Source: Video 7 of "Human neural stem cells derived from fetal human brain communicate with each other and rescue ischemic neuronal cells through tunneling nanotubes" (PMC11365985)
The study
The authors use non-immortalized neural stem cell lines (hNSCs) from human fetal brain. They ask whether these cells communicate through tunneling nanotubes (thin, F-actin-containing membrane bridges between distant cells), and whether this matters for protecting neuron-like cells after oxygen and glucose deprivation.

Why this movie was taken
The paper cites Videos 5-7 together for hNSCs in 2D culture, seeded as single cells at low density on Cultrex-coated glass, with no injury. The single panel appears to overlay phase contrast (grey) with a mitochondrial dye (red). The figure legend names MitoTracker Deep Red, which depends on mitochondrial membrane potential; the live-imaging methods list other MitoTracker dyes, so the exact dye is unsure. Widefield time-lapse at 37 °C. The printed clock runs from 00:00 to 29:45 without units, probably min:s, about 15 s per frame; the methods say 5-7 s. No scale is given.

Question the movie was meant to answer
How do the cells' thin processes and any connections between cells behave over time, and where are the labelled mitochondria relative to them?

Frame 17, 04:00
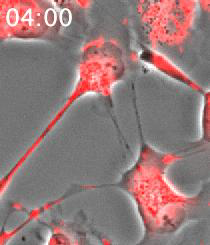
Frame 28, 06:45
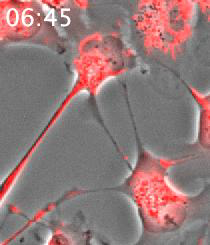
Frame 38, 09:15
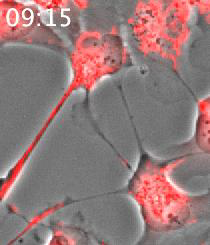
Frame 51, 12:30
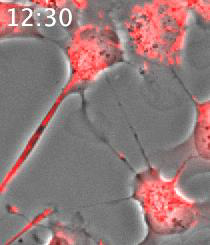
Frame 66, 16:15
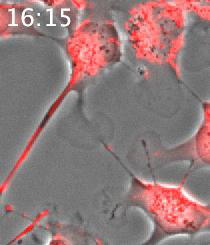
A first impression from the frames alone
A rounded veil grows partway along a thin link, as if the link carried a growth cone. Seen: from about 07:30 a faint patch lies beside the strand a short distance from the upper soma. It enlarges and by 15:15-16:15 has a rounded outline on both sides of the strand, while the stretch next to the soma stays a narrow dark neck. Known: branched actin builds such sheets on adhesive substrate. Inference: this part of the strand touches the matrix and is probably an upper-cell process crawling along a strand partly supplied by the lower cell. A link classed as a nanotube may therefore be composite and convert locally into a lamella.

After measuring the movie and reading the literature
A sheet grows along one thin cell link
In one recording, a rounded sheet grows out from beside one neural stem cell along a thin link that the source paper calls a tunneling nanotube; it looks like an ordinary crawling process of that cell, but which cell owns it and whether it touches the matrix were not tested.

The tests that would settle this (membrane label, z-position, actin reporter) cannot be run on this movie, and 0 of 3 independent movies repeat the event. What follows is one event on one link.

Neural stem cells on laminin-rich matrix move by spreading flat sheets and pulling out thin processes. Here one thin link, treated in the source paper as a tunneling nanotube, acquires such a sheet. It is real: in the overlay and in the phase channel of the same recording a faint patch becomes a rounded, two-lobed veil. Between frames 45 and 66 it widens from 32 to 54 pixels at one level, about 15 to 25 um. Rays from its left lobe meet a rim in 15-19 of 19 directions, against 6 of 19 before the veil and 2.4% per ray in bare matrix, with a shorter search there. The rim is not equally clear everywhere: one of the five tracked lines is weak or lost at frames 48-54, and the right edge nearly stops after frame 51.

The origin needs correcting. By eye, a ruffling patch is attached to a stub at the upper cell body by 03:45-04:15, not in mid-link at 07:30. It moves outward around the strand, leaving a neck 2-4 um wide. Later the upper cell's main process swings in and all three become one web.

The likeliest account is a lamella or growth cone of the upper cell advancing beside a pre-existing strand (about 70%). Ownership, matrix contact and branched actin are inferred. The lower cell is the main rival (about 16%), because a bulb at the strand's upper end joined the upper soma as the sheet began. The red dye cannot decide: the veil is dark, but so is another cell's fan.

Videos 5 and 6 are single channels of this recording. Sampled frames of Videos 1, 8 and 11 show no equal case; in Video 8 one cell's lamella grows beside a link carrying another label.

Fig. 4B prints this recording and follows a mitochondrion in the strand; the passages read do not mention the sheet. The mitochondrion moves about 18 um along the strand and rests near the sheet/strand junction. That fits transport in the strand, but does not show entry into the upper cell.

Lamellipodia advancing along filopodia are known, as are growth-cone-like waves. What remains is a caution about one link: substrate detachment was shown on other, fixed links, and this one may have an adherent segment.

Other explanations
1. Lower cell's process makes the veil at its far end (about 16%). For: strand runs to the lower cell; the bulb with red signal at its upper end (frames 1-14) joins the upper soma at 14-20, at onset. Against: later merger with the upper cell's process.
2. Another cell's lamella passing under the strand (about 8%). For: the right-hand cell spreads a disc around the free end of the second strand from about frame 60. Against: the veil is there earlier as a separate contour; right-hand lamella red 13.0 +/- 0.7, veil 0.0 and -0.06 +/- 0.17. But that cell's own thin disc is only 3.2 and the upper-right fan 0.09, so a thin sheet of another cell could also be dark; the colour test is weak.
3. Growth-cone-like actin wave on one continuous process (about 5%). For: soma-to-tip direction, similar speed. Against: nothing travels on beyond the junction; it ends as a web.
4. Halo, focus or compression artefact (<1%): rim and ray tests.

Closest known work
Nearest opened: PMC4167701 (by keyword): in fibroblasts the lamellipodium at a filopodium's base advances along its shaft toward a shaft adhesion. Same: sheet advancing from the base along a thin protrusion. Left as new: only that the thin structure here is an intercellular link published as a nanotube, and that a neck is left behind; n = 1.
PMC4805541 (by keyword): growth-cone-like actin waves leave the neuronal soma at 2-3 um/min. Same: shape, direction, similar speed. Differs: wave on a neurite, not a lasting web.
PMC10711657 (by keyword): TNT-connected CAD cells usually lack lamellipodia; under 2% of TNTs emerge directly from lamellipodia. Contrast; no conversion in the passages returned.
PMC13237313 (review, by keyword): TNTs are defined as not touching the substrate.
Abstracts only: PMC5741660, PMC5372798 (actin waves); PMC5455910 (nanotubes anchoring on micropillars).

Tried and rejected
Diffuse red as an ownership marker: display clipped, thin sheets dark anyway. Debris as drift measure: the automatic minimum jumped features in the first frames; about 3 px from frame 31 to 111, too little to explain the growth. Neck width before frame 45: trace caught by the trunk, not used. Rim tracks before about frame 39: rim lost, not used. Video 8 as a mosaic test: lamella at the soma, not along a link. Conversion of the nanotube itself into a lamella: not needed, since the sheet starts at the soma.

